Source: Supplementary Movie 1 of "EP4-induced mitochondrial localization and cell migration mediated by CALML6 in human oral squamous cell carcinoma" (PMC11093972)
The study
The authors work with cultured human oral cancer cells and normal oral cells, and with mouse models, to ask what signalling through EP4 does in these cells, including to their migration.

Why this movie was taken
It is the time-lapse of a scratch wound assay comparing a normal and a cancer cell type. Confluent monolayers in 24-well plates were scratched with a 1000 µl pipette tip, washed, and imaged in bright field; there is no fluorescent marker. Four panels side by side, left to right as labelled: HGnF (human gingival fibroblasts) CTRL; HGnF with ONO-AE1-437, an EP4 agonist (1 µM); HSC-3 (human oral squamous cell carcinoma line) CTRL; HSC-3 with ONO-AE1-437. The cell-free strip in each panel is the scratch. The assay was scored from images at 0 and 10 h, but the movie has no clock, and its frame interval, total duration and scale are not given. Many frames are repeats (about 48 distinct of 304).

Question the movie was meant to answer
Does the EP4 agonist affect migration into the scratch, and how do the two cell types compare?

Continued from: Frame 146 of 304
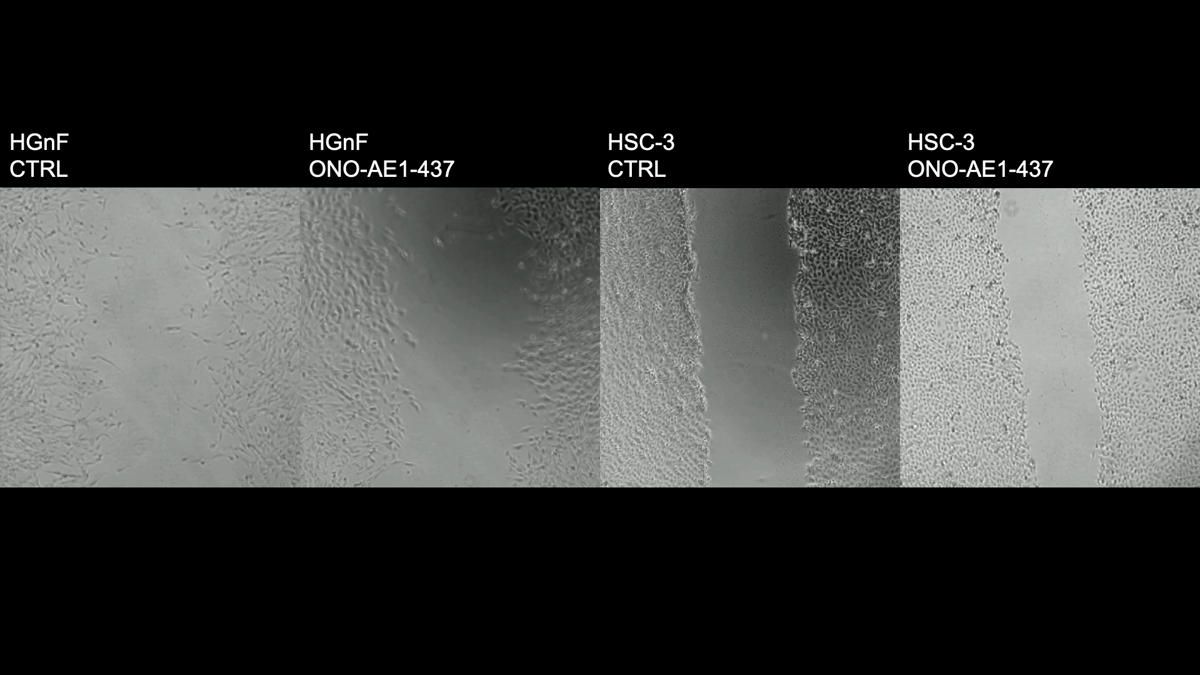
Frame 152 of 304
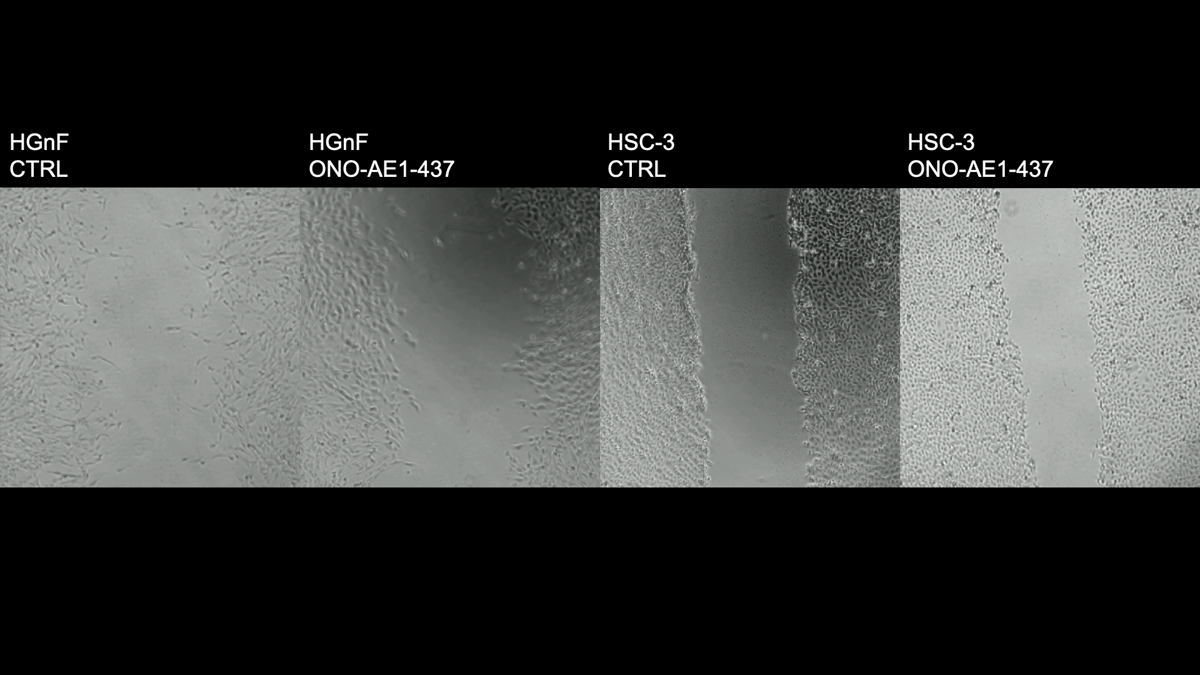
None of the four cell populations has moved over this interval. In both HSC-3 wells the packed cells keep their shapes and neighbours cell by cell, the lobes along the margins hold their outlines, and even the compact rounded cells near the agonist-treated edge stay in place. The leading HGnF are equally fixed, both the control scouts and the cells at the tips of the agonist-treated projections.

Living sheets that were rearranging at every recent step would not freeze together, so this is almost certainly the same time point repeated rather than a pause in migration. It adds nothing on speed, on the fate of the rounded cells or on EP4. The state remains that of the last step: fibroblasts dispersing mostly as single cells, carcinoma cells advancing as joined fronts, and no clear gain from the agonist in either type.

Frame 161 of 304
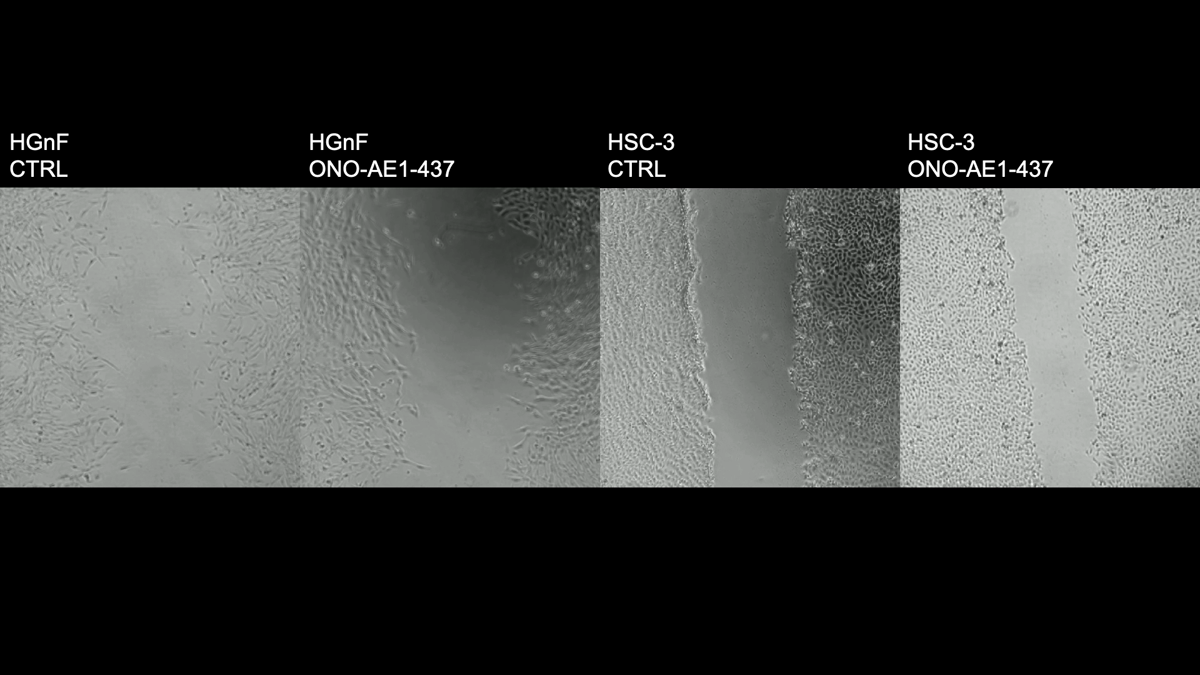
The HSC-3 fronts take another step into the wound, still as joined sheets, and for a second step running the agonist-treated wound narrows about twice as much as its control. Both treated margins gain roughly a cell width and form shallow, attached lobes; the control gains about half that, unevenly along its length. The repeated difference strengthens the case that EP4 promotes carcinoma advance, though it is still one well per condition and a small lead.

In the HSC-3 control, a paler, ruffled fringe now extends ahead of the dense rim along one margin. Its thin, scalloped shape suggests front cells flattening and pushing out lamellipodia while the packed cells behind follow slowly, though a focus change may sharpen it.

The control fibroblasts have again rearranged singly at the front. Treated HGnF at the leading tips look longer and thinner and reach further in, so they keep dispersing with EP4 activated, with no clear gain over control.

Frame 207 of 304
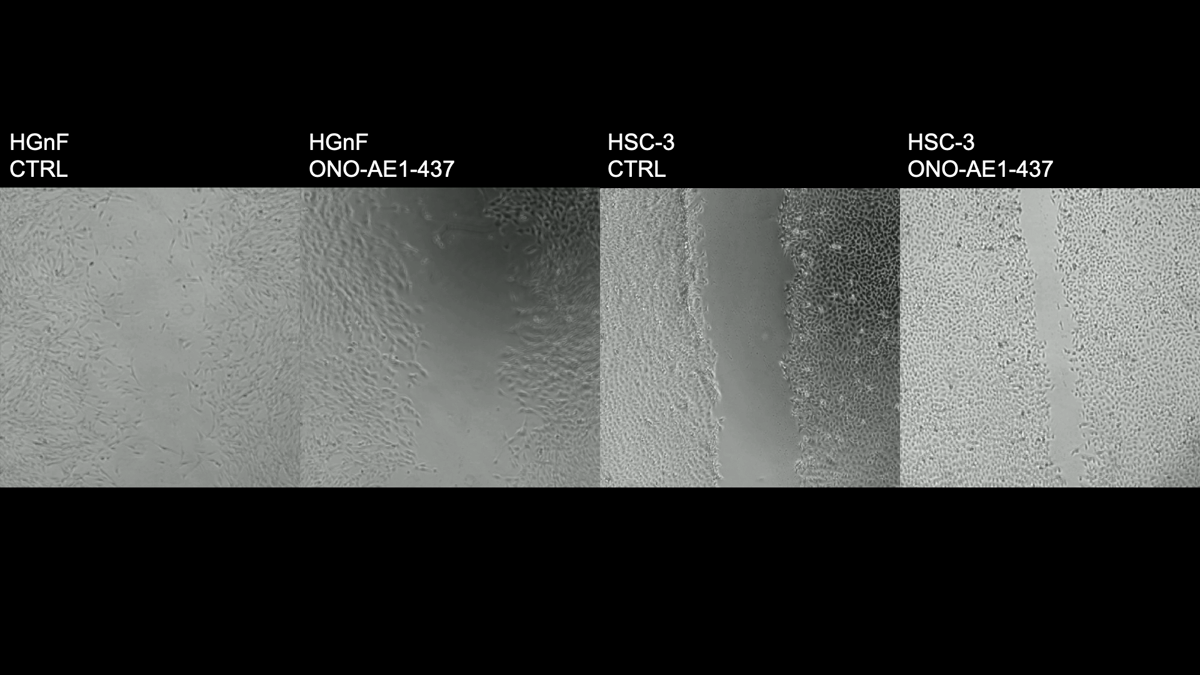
The agonist-treated HSC-3 sheet now pulls clearly ahead. Both its fronts advance by about three cell widths over successive steps, and the remaining gap falls to half its width at the last note or less. They move mostly as joined fronts, but on one margin a few elongated cells come to lie one or two cell widths ahead of the dense rim and stay there; they may have detached or be joined by flat, faint lamellae. The control HSC-3 edges gain only about one cell width each: lobes on one margin push further out, and on the other the dense rim loosens into a broader, ruffled fringe. Control cells well behind the front also shift toward the wound, by only a fraction of a cell width per step and mostly beside the same neighbours, so this sheet flows as a slowing whole. If the panels share a time base, the lead has persisted and grown, which fits EP4 promoting carcinoma advance, perhaps through cAMP or PI3K acting on protrusion and adhesion. It is still one well per condition.

In the control sheet, bright rounded cells come and go and some now sit in close pairs, which makes mitosis more plausible. Division could add cells but is unlikely to explain the lead alone.

Control HGnF keep seeding the gap singly, with scattered cells well inside it. Treated HGnF edge in as aligned groups, about as far as control fibroblasts and slightly further than untreated HSC-3, so the agonist gives fibroblasts no comparable boost.

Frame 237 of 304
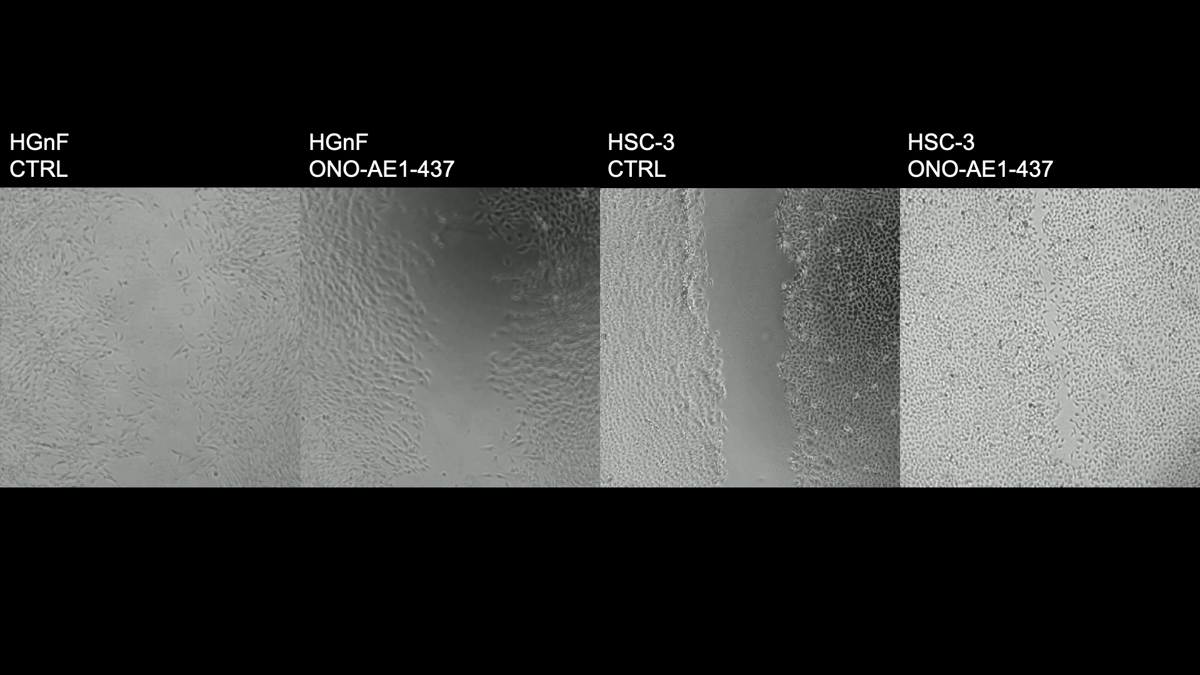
The two HSC-3 fronts in the agonist-treated well now begin to meet. Each advances roughly two cell widths, narrowing the strip along its length until cells touch or bridge it at several points. What remains is a narrow, irregular cleft running much of the wound's length, broken by these contacts and widest in its lower stretch, where single elongated cells project into it. Opposing cells that touch probably stop protruding there and build new junctions; bright field cannot show the junctions.

The control HSC-3 wound stays widely open, gaining about half a cell width per edge. On one margin, cells flanking a notch push inward while the notch itself lags, so advance remains locally uneven. The cells behind keep almost the same places and neighbours from step to step, so the whole control sheet is slowing, not just its edge. The treated lead has therefore ended in near closure, which fits EP4 promoting carcinoma migration, still with one well per condition.

Control HGnF keep scattering singly through the gap. Treated HGnF inch in as aligned projections, but their wound stays open and narrows less than the control's, so EP4 activation gives these fibroblasts no comparable boost.

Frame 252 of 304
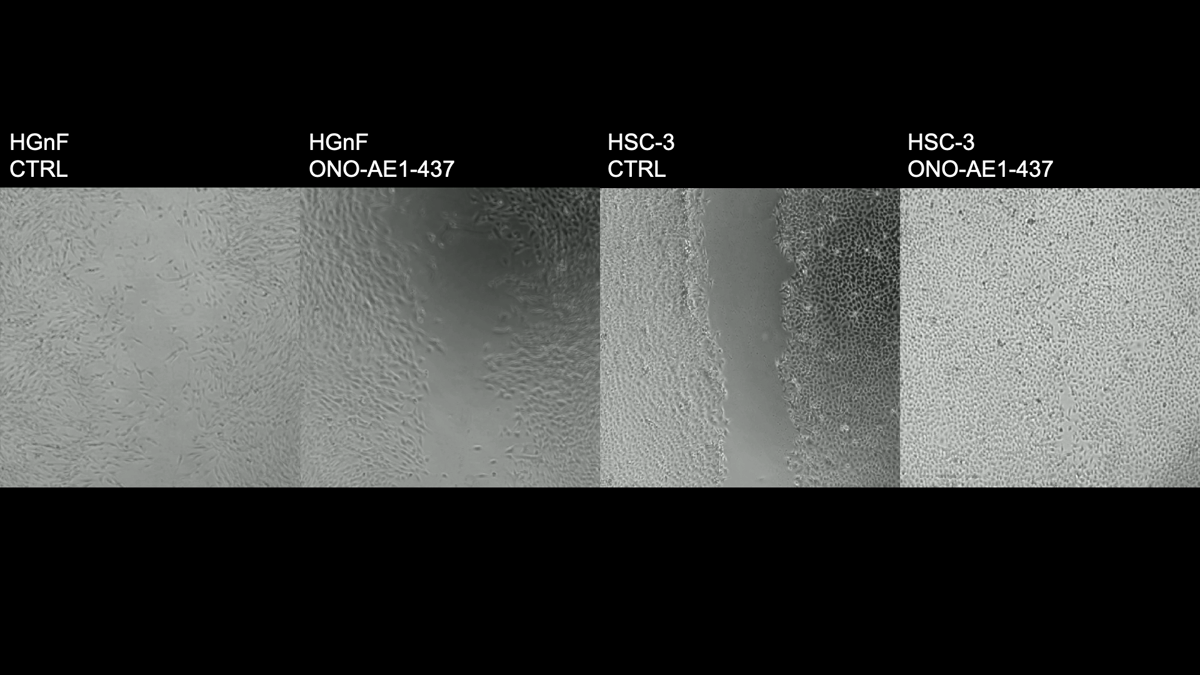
The agonist-treated HSC-3 fronts all but finish sealing the wound. In a single late step the opposing cells bridge nearly all of the cleft, leaving a small pale remnant in its lower stretch, where it had been widest and where a few cells already lie, and a smaller sparse patch higher up. Cells of the two margins now form one cobbled sheet. Contact probably stops their protrusions and lets new junctions form, as in other epithelia, though bright field shows only the closeness.

The control HSC-3 sheet is close to a standstill: the wound stays wide, the lagging notch persists, its flanking cells shift by a fraction of a cell width, and the packed cells behind keep their places and neighbours almost unchanged. This is a real step, since the treated wells change across it, so the untreated sheet has slowed while its gap is still open. With its own gap closed, the treated sheet can no longer reveal any further lead.

Control HGnF scouts change places singly within the gap. Treated HGnF shift slightly at their projections but leave the wound open, so the apparent EP4 benefit remains confined to the carcinoma cells, in one well per condition.

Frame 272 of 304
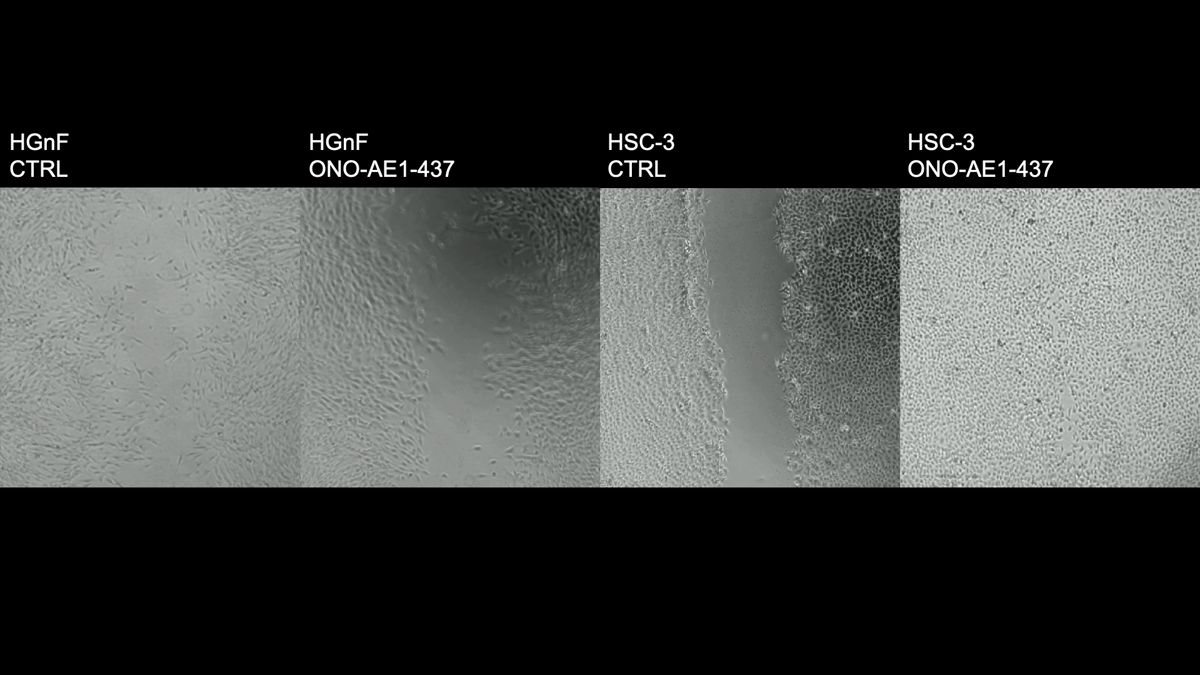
None of the four cell populations has moved over this interval. In the HSC-3 control, the lagging notch, the lobes beside it and the bright rounded cells behind the margin all keep their shapes and places. In the agonist-treated HSC-3 sheet the small pale remnant of the wound is neither filled nor reopened, and the HGnF scouts and aligned projections are equally fixed.

As before, migrating cells would not all stop at once, so this is almost certainly one time point held on screen, possibly the last of the recording. The open HSC-3 control wound should therefore not be read as arrested migration, nor the remnant as a gap that cannot heal. The comparison stands as at the last note: agonist-treated carcinoma fronts have joined while their control stays widely open, and the fibroblasts show no comparable gain, with one well per condition.

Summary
Scratching gave each monolayer a free edge, and each cell type refilled the gap in its own way. The margins held still until frame 55, then changed in steps about 15 frames apart, the last at 252; the movie has no clock, so only frame numbers can be given. HGnF fibroblasts left the edge largely as individuals, clearly by frame 70, and control cells were scattered through the gap by the end. Treated fibroblasts kept a more aligned front with a few leading cells. HSC-3 carcinoma cells advanced mainly as joined sheets, probably because junctions couple leaders to followers; a few cells stood ahead of the treated front around 192–207.

The two HSC-3 wells narrowed by similar amounts to frame 131. The treated well then gained about twice as much per step from 146 and led clearly by 207. Its fronts began meeting by 237 and had almost sealed by 252. The control HSC-3 gap was still open at the end, having lost just over half its width, and its whole sheet had nearly stopped moving. HGnF gaps narrowed by about 60% in control and about half with agonist. EP4 signalling itself was never visible.

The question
The movie answers partly. The agonist goes with faster closure in HSC-3: roughly similar gaps at frame 1 (the treated one slightly narrower) become an almost sealed sheet beside a control still open. The same direction appears in other movies of this study: agonist-treated HSC-3 close before their control in the N-acetylcysteine movie, as do treated shCTRL cells in the CALML6 movie, while the difference is smaller in the CaMKK2 movie. HGnF show no comparable boost; treated fibroblasts close no faster than controls and end somewhat behind, though dispersed cells make their edges hard to define. Absence of receptor is not an obvious reason, since EP4 stimulation raises IL-6 in HGnF too (PMC12859506). Untreated HSC-3 do not outpace untreated fibroblasts; if anything the fibroblasts cover more ground. The cell types therefore differ mainly in migration style and agonist response. One well per condition here, no clock, and no receptor block or knockdown in this movie prevent a firm causal or quantitative claim.

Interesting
First, the HSC-3 lead emerges late, after frame 131, because two trends part: treated edges speed up from about half a cell width to nearly one per step, while control edges slow from over half to about a quarter or less. EP4 may sustain movement rather than start it, or act through slow changes such as gene expression; in these cells the agonist induces IL-6, and EP4 has also been linked to calcium entry through Orai1 (PMC12859506). Confidence is moderate to high about the timing, since the N-acetylcysteine movie also diverges late, and low about the cause. Replicated, time-stamped tracking with brief versus continuous agonist and a transcription inhibitor would test it.

Second, the treated HSC-3 sheet fills its wound without clear thinning of the visible cell packing behind the front. Cells may be drawn from far behind the edge, or division may supply them. Control cells far behind the edge do shift toward the wound; treated cells rearrange too much between steps to be followed. That mixing cannot be credited to EP4, because untreated HSC-3 in the N-acetylcysteine movie are just as hard to follow. Confidence is moderate about the packing, low about the source. Nuclear tracking, EdU labelling and mitomycin C would separate these.

Third, treated fibroblasts advance in a more aligned, cohesive front than controls. EP4 might alter their polarity or adhesion, but their margin began more folded and their image contrast differs. Confidence is low. Matched insert-made gaps, alignment measurements, N-cadherin staining and an EP4 antagonist would test it.

